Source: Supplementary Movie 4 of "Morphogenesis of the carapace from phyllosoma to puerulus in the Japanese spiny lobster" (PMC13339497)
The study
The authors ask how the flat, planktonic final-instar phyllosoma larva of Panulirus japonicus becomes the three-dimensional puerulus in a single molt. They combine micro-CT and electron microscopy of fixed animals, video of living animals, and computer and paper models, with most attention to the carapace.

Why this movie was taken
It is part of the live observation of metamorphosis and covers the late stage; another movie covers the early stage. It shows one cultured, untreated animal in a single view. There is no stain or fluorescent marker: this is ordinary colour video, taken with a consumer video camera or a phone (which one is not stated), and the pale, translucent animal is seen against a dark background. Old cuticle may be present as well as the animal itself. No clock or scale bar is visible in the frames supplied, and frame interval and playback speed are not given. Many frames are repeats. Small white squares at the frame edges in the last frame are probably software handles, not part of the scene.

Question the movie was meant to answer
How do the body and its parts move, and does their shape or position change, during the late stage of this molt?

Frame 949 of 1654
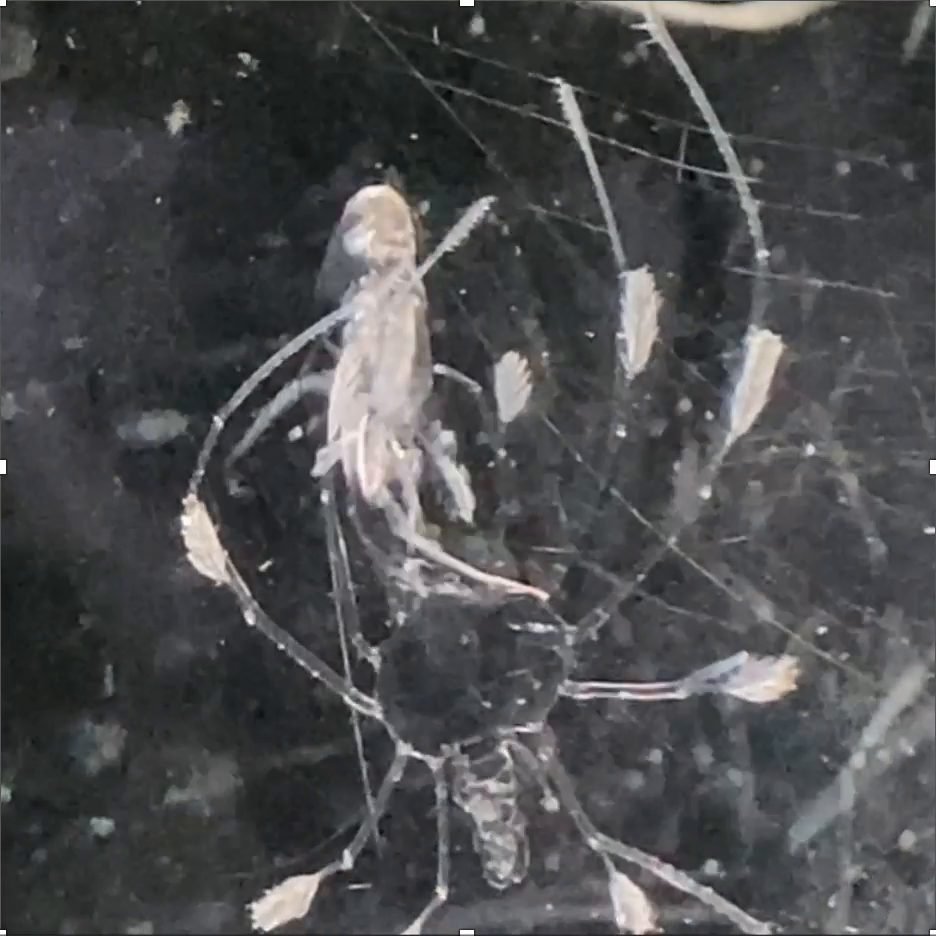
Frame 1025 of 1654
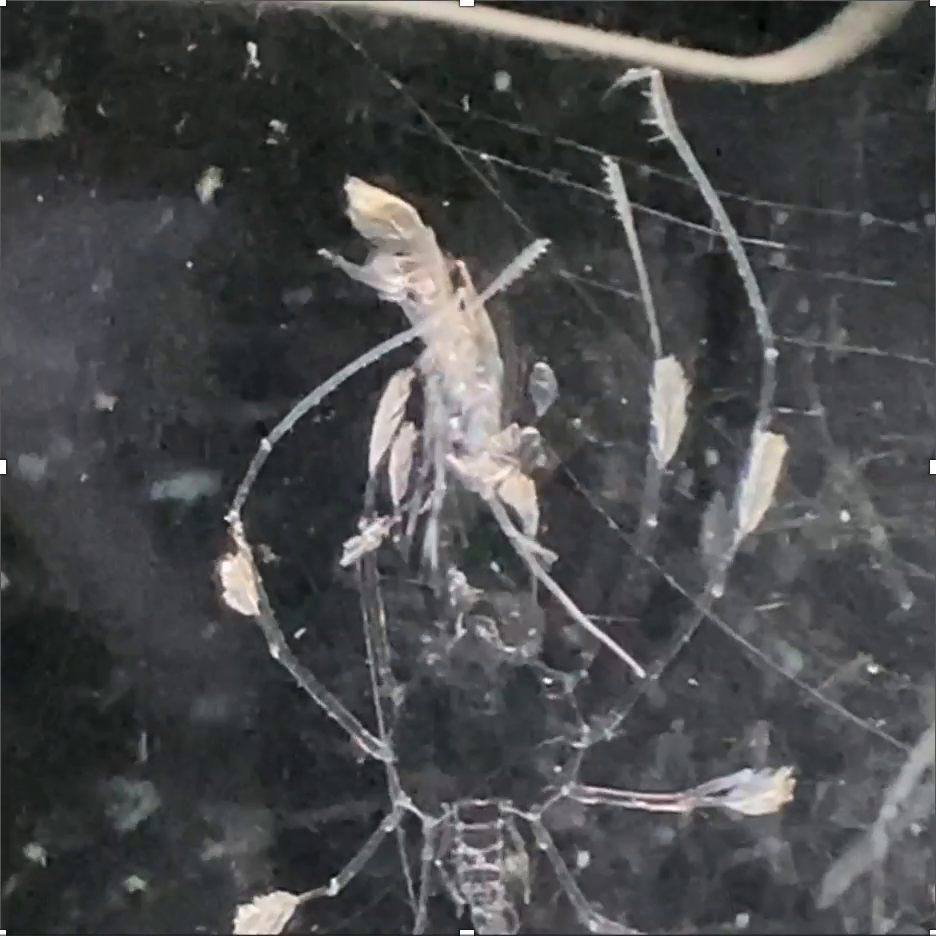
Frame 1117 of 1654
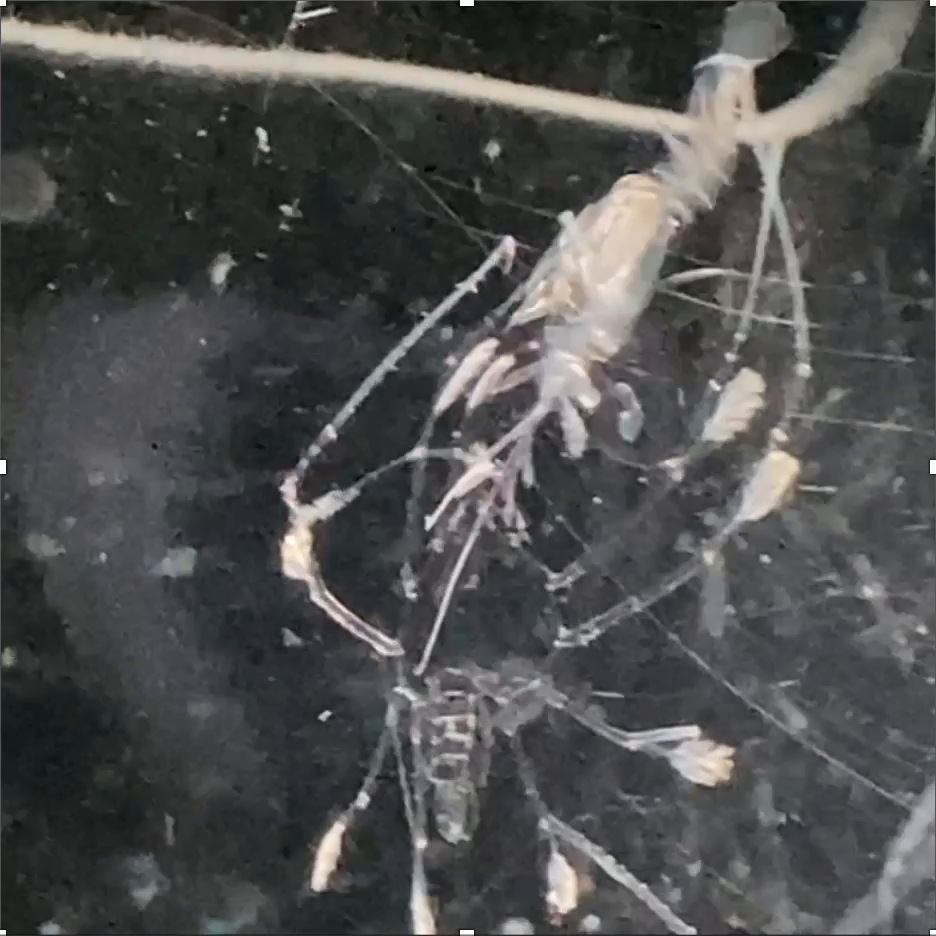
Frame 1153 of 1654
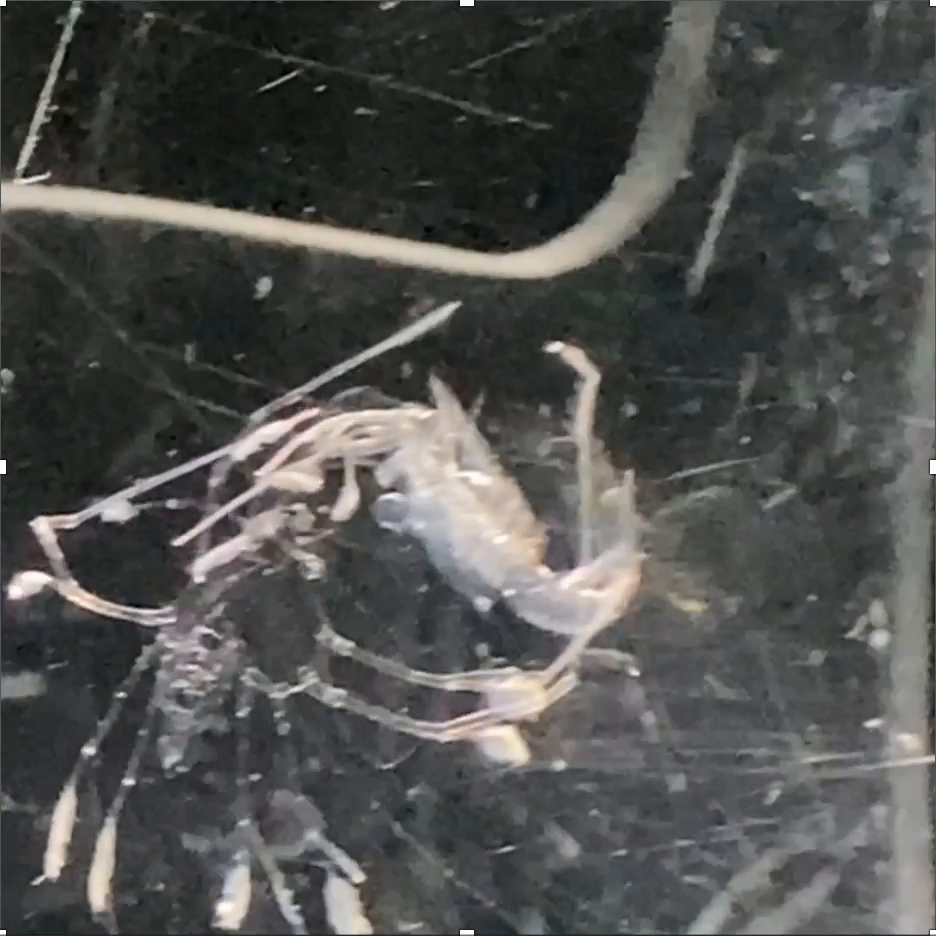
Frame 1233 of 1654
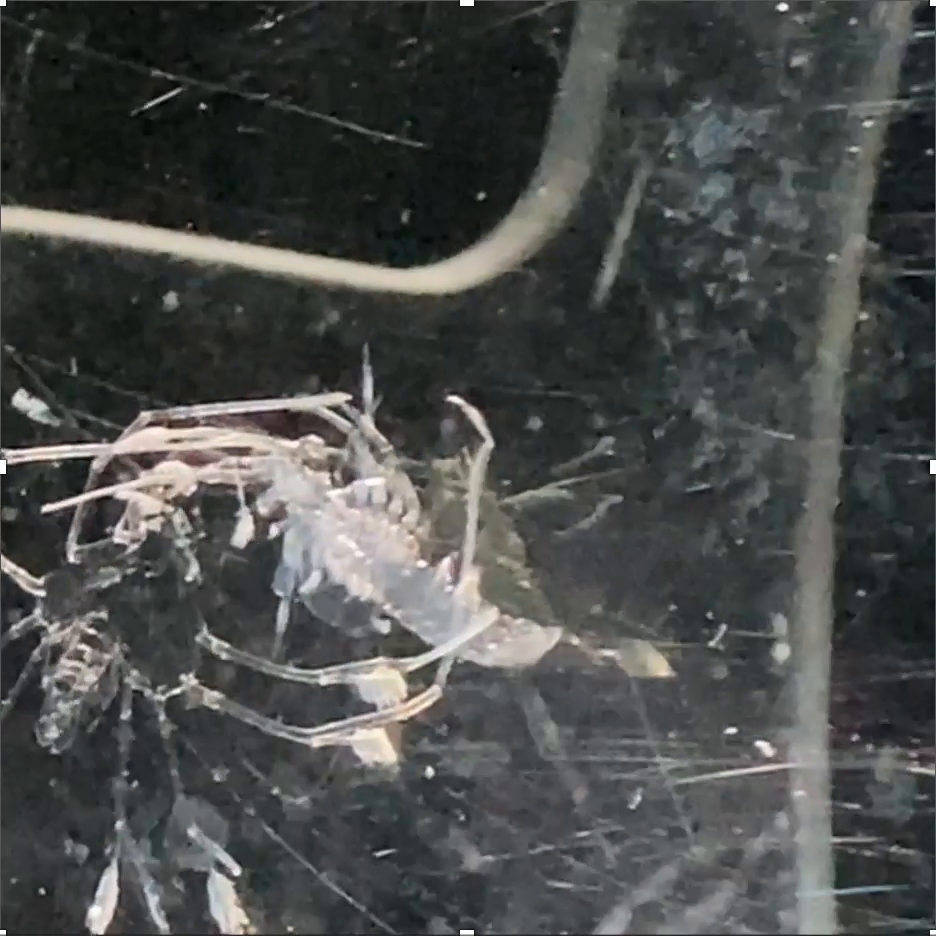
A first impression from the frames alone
The tethered puerulus turns in one rotational sense, by roughly one and a half turns. In the sampled frames the tail points one way (880), reverses (949), comes round to its starting direction (1261 to 1435) and reverses again (1482 to 1509). Each step continues in the same sense about the head. The background rim keeps its orientation, so the camera did not rotate. By eye the cast follows part of the way, so the animal's turn relative to the cast is smaller, perhaps three quarters of a turn. The notes describe each pivot separately but not the common direction. My guess is that an asymmetric hold, for example one antenna or limb retained on one side, converts symmetrical tail strokes into rotation. The turning might also help twist the cast into the narrow train seen at 1389. The paths between some samples (926 to 949, 1457 to 1482) are inferred from the short way round.

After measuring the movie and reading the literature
Moulting lobster turns back-first while tied to its skin
In one filmed moult, a newly emerged spiny lobster still held by its head end to the old skin swung about one and a half turns in one direction over six bursts, with its back appearing to lead each time, so ordinary symmetrical tail flips may be enough to explain it.

First, what is missing. There is one view, no blinded scoring of belly side, and no unhandled second animal; the cause of the turning is therefore untested. What stands is a description of one molt and a reading of it.

The first reader saw the emerging puerulus turn in one sense by about one and a half turns. That is confirmed. I digitised the trunk from head to abdomen base in 41 frames and checked each line on the picture. The axis turns clockwise by 550 degrees from frame 868 to 1510, in six of six bursts the same way, with slow drifts back of at most 16 degrees. The two unseen paths go the way assumed. The camera is not the cause: the rim slope varies by about 6 degrees from 1117 to 1336, and background correlation gives at most 1.5 degrees per link from 1162 to 1492. A cruder chain of matches drifted 47 degrees; even that could not explain 550. By eye, the cast swings about half a turn the same way.

The suggested mechanism, a one-sided hold producing yaw, is not supported. In six of six bursts the belly, marked by legs and curled tail, was read on the trailing side, though two bursts begin in belly view and are readable only late. The face shown changes too: paired leg bases at 868-904 and 1300-1345, side or back views at 937-1024 and 1477-1510. A flat turn would keep one face. The movement looks like partial backward somersaults about the held head. A ventral tail flip should push the body towards its back, and such strokes would add up without left-right asymmetry; that step is inference. Against it, roughly 65 of the 550 degrees accrue while the belly still partly faces the camera, so some yaw or roll is mixed in, and a one-sided hold may choose the side.

Movie 2 agrees in part. Two of two scored runs, about 3791-3971 and 4191-4281, turn counter-clockwise, again with the belly trailing where readable. But this was read by eye at every tenth frame, a pipette touches or holds the cast, other stretches were not scored, and it may not be a different animal. Movie 3, an earlier stage, shows no turning.

The paper reports only abdominal pumping, and Fig. 2d is a single still. Tail-flip propulsion is well known. What is left as new is the cumulative back-leading turn during this molt. A side view of several unhandled molts would decide it; belly-leading turns of similar size would refute it.

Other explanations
1. Asymmetric hold (one antenna or limb retained) producing yaw, the first reader's guess, about 0.2. For: old limb cuticles stay attached, the animal rolls to the same side at both belly-view starts, and about 65 of 550 deg accrue with the belly still partly facing the camera. Against: face changes, back-leading strokes 6 of 6, image sense reversed in Movie 2. It may act jointly by choosing the roll side. Not tested directly: the retained part was not identified.
2. Camera or dish rotation, about 0.01. Against: rim and background fits.
3. Water flow or handling, about 0.06 in Movie 4. No tool is seen in the frames viewed; turns coincide with tail strokes. In Movie 2 handling may contribute substantially.
4. Chance run of independent swings, about 0.08. Six of six one way is p about 0.03 two-sided if independent, which they are not.
5. Turning functions to twist the cast into a train: cannot tell. The cast is bundled at 1354-1402, but torsion is not resolved and pulling alone could gather it.

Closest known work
Nearest opened for this animal: PMC13339497 (source): same movie, abdominal pumping reported, no turning.
Nearest opened for the mechanism: PMC11288282 (keyword passages): crayfish tail flips, free and tethered, forces and vortices. Same propulsive act; not a molt and no cumulative turning about a cast in the passages read.
PMC10068603 (keyword passages): krill escape by tail flip with body bend angle measured; free-swimming, no tether.
PMC4550925 (abstract only): molecular study of the same transition in Sagmariasus verreauxi.
From general knowledge, not checked: lateral-giant tail flips pitch crayfish up and over.
Left as new: the description that, in this filmed molt, bursts of tail flexion add up to about 1.5 turns in one sense with the back leading while the cast is still attached.

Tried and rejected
Long-baseline ORB failed and chained ORB (+47 deg) is unreliable because animal and cast supply matches; replaced by rim fitting and background correlation, which are themselves weak before 1099 and after 1492. First ORB run returned nothing. The 0-deg correlation for 880 to 1621 is not used because fixed edge handles could produce it. Movie 2 was not digitised (every 10th frame, moving camera, pipette). The cast axis was not digitised. No automatic segmentation was attempted. Two last searches (lateral-giant somersault; rotation during decapod molt) were refused because the call budget ended, so literature coverage is thin and absence from print is not established.

